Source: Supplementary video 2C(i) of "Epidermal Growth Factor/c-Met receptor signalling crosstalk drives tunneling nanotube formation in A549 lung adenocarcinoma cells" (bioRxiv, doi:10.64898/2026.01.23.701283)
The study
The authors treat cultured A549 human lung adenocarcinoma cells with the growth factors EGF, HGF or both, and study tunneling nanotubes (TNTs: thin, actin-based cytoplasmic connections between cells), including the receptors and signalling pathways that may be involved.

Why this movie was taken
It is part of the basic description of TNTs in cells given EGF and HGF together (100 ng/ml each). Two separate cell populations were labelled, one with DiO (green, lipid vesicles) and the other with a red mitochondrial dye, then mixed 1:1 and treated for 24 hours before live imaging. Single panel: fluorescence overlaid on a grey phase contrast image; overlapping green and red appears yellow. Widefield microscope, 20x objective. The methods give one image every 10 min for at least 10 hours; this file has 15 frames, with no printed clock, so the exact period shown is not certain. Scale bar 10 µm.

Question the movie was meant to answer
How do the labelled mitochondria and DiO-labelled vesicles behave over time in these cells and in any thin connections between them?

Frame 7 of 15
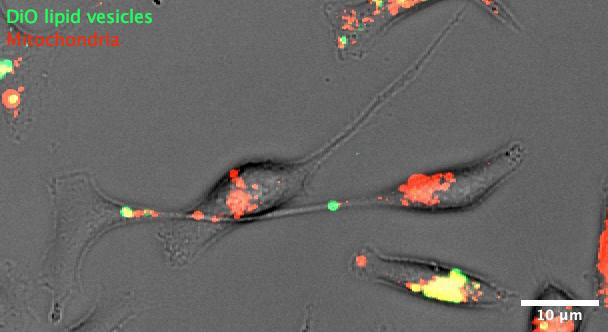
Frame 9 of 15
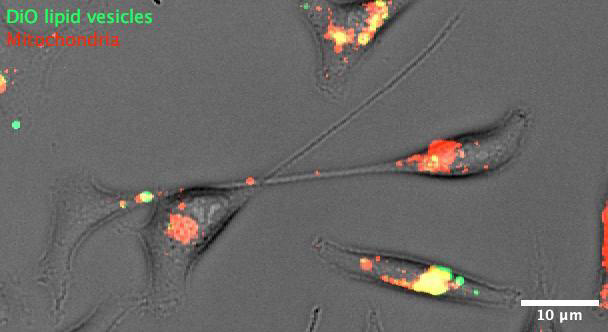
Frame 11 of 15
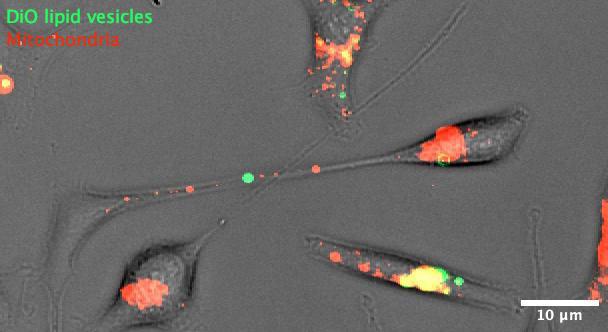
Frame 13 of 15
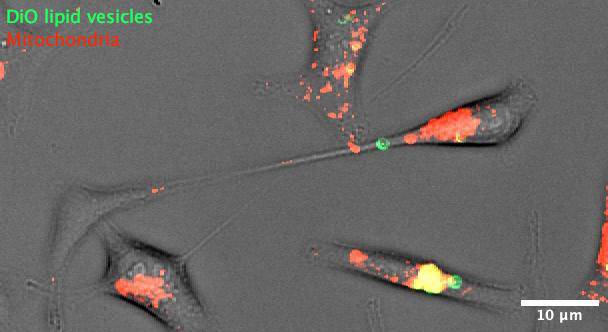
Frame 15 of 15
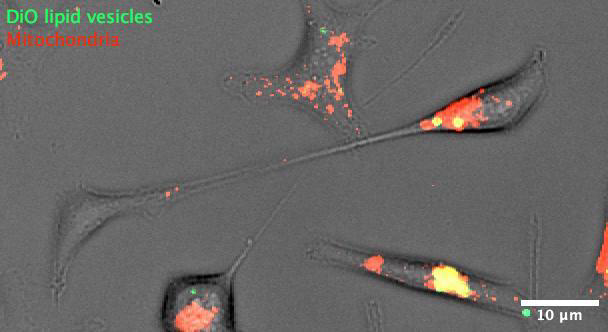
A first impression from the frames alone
Cargoes move as a convoy that compresses toward the spindle cell, with the rear fastest and the front slowest. Seen: in frame 11 a mitochondrial punctum, the second DiO vesicle and a trailing mitochondrial punctum lie in that order along the process, and the same order can be followed into frames 12 and 13. By my rough estimate in scale-bar units, the steps are about 7, 9 and 11 µm from front to rear (frames 11 to 12), then about 7, 8 and 10 µm (frames 12 to 13). Both gaps shrink while the order holds. Two cargo types therefore share a speed that seems to depend on position. Inference: my notes read the vesicle gaining on the punctum as separately carried cargo, but a graded speed also fits shared motion. Examples are a contracting cytoskeletal core, or cytoplasm slowing as the tube widens into the cell. Independent motors could give this by chance, since there are only three objects and a few intervals, and identity is inferred between frames.

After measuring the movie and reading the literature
Three cargoes bunch up entering a cell
Two mitochondrial spots and a lipid vesicle moving along one thin cell process bunch up on their way to a cell body, rear fastest, for two 20-minute steps; the source paper's figure already marks the sequence, and the movie is too slow to tell separate carriage from a brief shared movement.

No test available here can separate motor carriage from shared flow: that needs faster imaging, an inert tracer and inhibitors. What follows concerns one convoy on one process.

A thin process joins a broad fan to a spindle-shaped cell. In frames 11-13 a mitochondrial spot, a DiO vesicle and a second mitochondrial spot travel along it in file towards the spindle cell. Steps from front to rear are 7.3, 9.6 and 11.8 µm, then about 6, 9.0 and 11.1 µm; the gaps shrink from 9.3 to 4.0 and from 8.0 to 3.8 µm. Position error cannot produce this order. The paper's arrows link the same objects and its times make each step 20 min, so speeds are about 5-10 nm/s. Thus the first reader's numbers hold for 2 of the 3 intervals in frames 11-14. In the third the vesicle outruns the rear spot and their gap reopens to 4.9 µm; one interval earlier the vesicle was faster than the front spot.

Is there a fixed speed for each position? No: 21 of 28 pairs of different cargoes starting within 25 px of the same place differ at least 1.5-fold. The front spot was slow from its first measured step and was speeding up towards the cell; an earlier vesicle did not slow on approach; pooled speed and position are uncorrelated (rho -0.01, n=16).

That does not exclude a shared movement that changes with time, because none of the 28 pairs is simultaneous. Two further small spots, predicted from the gradient to reach x 328 and 339 in frame 12, are seen at about 326 and 344, and in successive intervals the largest step occurs progressively nearer the cell. Both count against purely separate carriage, though links by order favour smoothness. On the other side, the gap between these two spots grew, and lysosomes in the paper's other movie move in opposite directions in one nanotube.

I favour separate carriage with changing rates (50%) over a passing shared movement (35%); both are inferred. Slow, saltatory, microtubule- and KIF5B-dependent mitochondrial transport in nanotubes is known (PMC5833423), and 20 min sampling hides pauses.

Fig 2C(i) already displays this sequence with coloured arrows; the text gives mean rates but, in the passages read, no graded speed. The nearest earlier report, from the same group, shows the same cargoes in HGF-treated A549 nanotubes (PMC10427768). The finding is a true but brief bunching, with cause unresolved.

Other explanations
1. Brief shared motion (core contraction or cytoplasmic flow passing along the process, frames 10-14): about 35%. For: the five-object gradient in 11→12 and the travelling peak; 3-10 nm/s lies within the 1-100 µm/h that PMC5544698 gives for bulk translocation. Against: gap between the two small spots grows while the others shrink; linked in order, a small spot moves 27 px forward then 28 px back (x 287, 314, 286; frames 13-15) while the rear spot moves 25 px forward in 14→15, though this link is weak. Process width gave no usable test: focus changes and 0-23 px scatter.
2. Fixed speed map (tube widening, steady core flow): about 5%. For: two intervals; two tracks decelerate. Against: 21 of 28 same-place pairs differ at least 1.5-fold (includes vesicle 1, whose frame interval is undocumented, and pairs that are not independent); pooled rho -0.01, n=16.
3. Own rates plus slowing at the soma junction only: about 5%. For: last steps of vesicle and rear spot. Against: vesicle 1's last step is its largest.
4. Mismatched identity: about 5%. For: 20 min gaps, merged blob in frame 13. Against: size, order and the authors' arrows.
5. Drift or soma motion: under 1%; a common shift cannot change gaps (soma centroid x 437 to 447 in frames 9-13).

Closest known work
Nearest: PMC10427768 (opened, passages), same group. HGF-treated A549, same dyes; DiO vesicles and mitochondria move along TNTs, two vesicles going the same way. Differs: no position-speed comparison in the passages read. What is left as new is only the short graded spacing in one convoy.
PMC5833423 (opened, passages): mitochondria in membrane nanotubes, mean 17.5 ± 2.1 nm/s, saltatory, up to 256 nm/s, slowed by nocodazole and KIF5B knockdown. Slow means can come from stop-and-go motors; other cells.
PMC11011538 (opened, passages): mitochondria in B-lymphoma TNTs, 28 ± 11 nm/s, discontinuous; kinesin and myosin VI.
PMC5544698 (opened, passages): bulk forward movement of microtubules and docked mitochondria in axons; the model for shared motion, but in neurons and towards the tip.
PMC6334941 (not opened; abstract): theory of solid bodies moving in membrane tubes.

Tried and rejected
Fixed speed map: pooled correlation none (rho -0.01, n=16), while the same test recovers the six claimed steps (rho -0.89, p 0.02); 21 of 28 same-place pairs differ at least 1.5-fold. My first report used same-place pairs as evidence for separate carriage; all 28 come from different intervals, so they cannot exclude time-varying flow, and I lowered that reading from 75% to 50%. Small-spot test added: 2 of 2 spots fit the 11→12 gradient within about 5 px, against my reading. Jitter and soma motion cannot make the gradient. Process width: inconclusive. Vesicle 1: no clock for frames 1-8, and its frame 8 identity at the soma edge is inferred.

